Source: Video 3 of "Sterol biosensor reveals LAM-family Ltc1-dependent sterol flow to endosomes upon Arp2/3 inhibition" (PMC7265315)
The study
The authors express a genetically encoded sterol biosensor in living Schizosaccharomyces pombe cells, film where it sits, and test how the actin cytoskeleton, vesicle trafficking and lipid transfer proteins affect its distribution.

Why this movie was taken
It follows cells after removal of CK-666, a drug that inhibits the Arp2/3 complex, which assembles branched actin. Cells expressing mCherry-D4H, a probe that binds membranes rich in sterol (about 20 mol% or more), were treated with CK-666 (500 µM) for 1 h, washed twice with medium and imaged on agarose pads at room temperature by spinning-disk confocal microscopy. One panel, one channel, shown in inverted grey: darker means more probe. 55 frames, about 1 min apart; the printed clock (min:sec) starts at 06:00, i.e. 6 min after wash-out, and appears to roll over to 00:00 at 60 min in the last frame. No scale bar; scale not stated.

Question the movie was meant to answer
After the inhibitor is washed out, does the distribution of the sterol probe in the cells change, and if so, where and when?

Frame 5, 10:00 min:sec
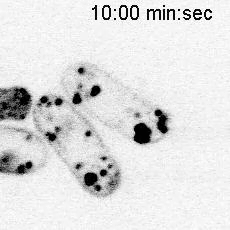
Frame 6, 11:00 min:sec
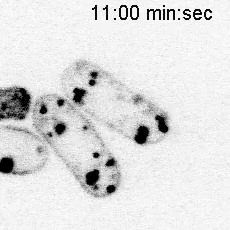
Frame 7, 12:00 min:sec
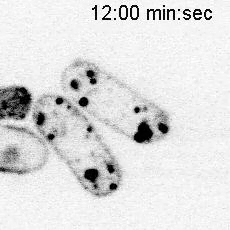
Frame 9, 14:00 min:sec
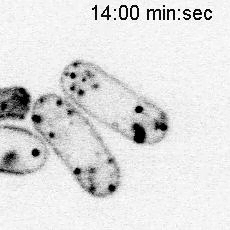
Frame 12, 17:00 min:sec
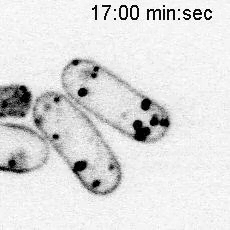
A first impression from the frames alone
Flank sites visited repeatedly by sterol-rich bodies may seed the later dark lateral stretches. Seen: a small body sits at nearly one place on the lower cell's flank in most frames from about 10 to 18 min. An irregular mass with an inward projection occupies almost the same place from 25 min and flattens until about 30 min, and a round body is there at 32 min. At 33 min the darkest beads on that flank lie where the mass had been, and the site later falls inside the longest dark stretch of this cell. In the upper cell, an elongated then round body lies at the outer shoulder at 28-30 min, where a dark stretch later begins. The notes concluded that visits leave no lasting patch, but they judged each visit over a few minutes. Inference: repeated docking could deliver sterol slowly, or a pre-existing cortical domain could both capture bodies and later hold sterol. Much of the flank darkens, so coincidence is possible.

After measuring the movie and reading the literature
Docked sterol bodies rarely predict dark cell sides
As two yeast cells recover from an actin drug, sterol-rich bodies do touch the cell edge at the places described; the membrane there may brighten briefly, but 5-13 minutes later only 9 of 18 visited places were above the typical unvisited level, so a lasting seeding effect is not shown.

When CK-666 is washed out, sterol held in internal bodies returns to the plasma membrane, and the sides of both complete cells later carry dark, probe-rich stretches while the poles stay pale. The first reader proposed that repeated touching by bodies seeds these stretches.

The result against my reading comes first. In the first 5 min after a visit, touched sites are slightly darker than random flank positions (+5.5 grey against -1.2, 19 tracks, p = 0.023), carried by 4 of the 19. At the lower cell's darkest site, the excess begins at 17 min, during the first visits, and two tracks there stay high 5-13 min later (86th and 97th percentile).

The visits are real. In the lower cell a small body sits at arc 282-288 at 10-18 min, an irregular mass moves from 266 to 276 at 25-29 min, and a round body is at 268 at 31-32 min. The darkest later segment, 284-286, lies beside the mass's arrival point, was somewhat dark before the mass came, and faces a neighbour that adds blur. In the upper cell a body moves along the shoulder at 28-31 min, where a dark stretch begins.

A lasting effect is not shown. At 5-13 min, 9 of 18 visited sites are above the median and 1 of 18 above the 95th percentile (p = 0.245); away from neighbours even the early rise is marginal (12 tracks, p = 0.058). An independent version over 3-18 min gave p = 0.17 with 17 tracks, while planted patches of 10 grey were found. Visit number did not predict final flank darkness in either cell. Of the 12 darkest segments, 5 were visited in 6 or more frames and 5 in none or one. Poles were visited most and ended palest. Both cells in the ltc1Δ movie have such stretches almost without bodies.

The simplest account for these two cells is that sterol collects along the sides by a side/pole rule, with docking largely incidental. The cause of that rule is untested. A short-lived handover from some bodies remains possible, at about one in five, but leftover body signal would look the same.

The paper reports recovery without describing where sterol first returns. Fig. 2B and 4C show dark sides, Fig. 3E dots near the cortex, and the Fig. 8 model leaves the return route open. Searches found no docking-site test. The paper has no second wash-out movie.

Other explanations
1. Some bodies leave a real but short-lived local patch, perhaps those that flatten. For: the 0-5 min test (p = 0.023, n = 19) and 4 of 19 high sites. At upper arc 38-46 an excess of about 10-35 grey often persists to 55 min. Against: lost at 5-13 min; of the 4 high sites 2 are the same lower flank region beside the neighbour (arc 272 and 267) and 1 is lower arc 230, a plain docked body whose excess faded to the 63rd percentile by 5-13 min; on free flank 1 of 12 exceeds the 95th percentile. Out-of-focus remains of the body would look the same. About 20%.

2. Capture: an already sterol-rich domain holds bodies and later darkens. For: arc 285-292 was above average before the mass. All 42 tracks show a raised pre-visit signal (6.7 against 1.4, p = 0.035). Against: the 17 longer tracks do not (1.2 against 1.4, p = 0.51), and the short detections include noise and body edges. About 10%.

3. Optical sum with the neighbour's membrane makes the lower stretch look longest. For: outside signal is raised there. Against: the upper cell's free flank also darkens. A contributor.

4. General, lasting seeding by repeated docking. For: the darkest lower segment (12 visited frames) and upper arc 92 (10 visited frames) begin to exceed the flank at 17 and 19 min, during or after visits; 4 of the 6 darkest segments (top 3 per cell) had 6 or more visited frames. Against: about half of all flank positions are visited that often (202 of 390), and all the counts above. About 5%.

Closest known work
Nearest, opened: PMC7265315, the source. Same movie; reports recovery and shows side enrichment in Figs 2B, 4C and (ltc1Δ) 5C; does not test docking sites against later darkness. What is left as new is only that test, and it is negative for lasting darkness with a weak short-lived rise.
PMC10746211 (passages opened): D4H in Candida albicans; cortical punctae decrease as ergosterol concentrates at the bud tip; growth sites rather than sides, no docking test.
Abstracts only, not opened: PMC11437197 / PMC10370159 (tip secretion drives membrane flow that depletes slow membrane-bound proteins; a possible cause of pale poles); PMC4463742 and PMC7760575 (non-vesicular sterol transfer at ER-membrane contacts in budding yeast).

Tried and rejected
Duplicate frames, drift, bleaching: none found that would explain it (sampled frames).
First body threshold over-called bodies and the script stopped; redone.
V6 body fraction 0.159 rejected, because thick flank signal trips the detector; V1 outline slipped at one tip, so V1 is qualitative only.
Step test for the 10-18 min visits was undefined over the whole interval; run per track it gives +13 (81st percentile) and +9 (91st) early, and +18 (86th) and +44 (97th) at 5-13 min, which counts for the reader at that site.
My earlier sentence that ordinary docked bodies gave smaller steps or none was too strong: lower arc 230 gave +38 (95th) early. Withdrawn.
Calling the mass an invagination: suggestive T shape at 25 min, untestable without a membrane marker.
Tests that cannot be run here: more wash-out cells, z-stacks, membrane, Pil1 or ER markers.

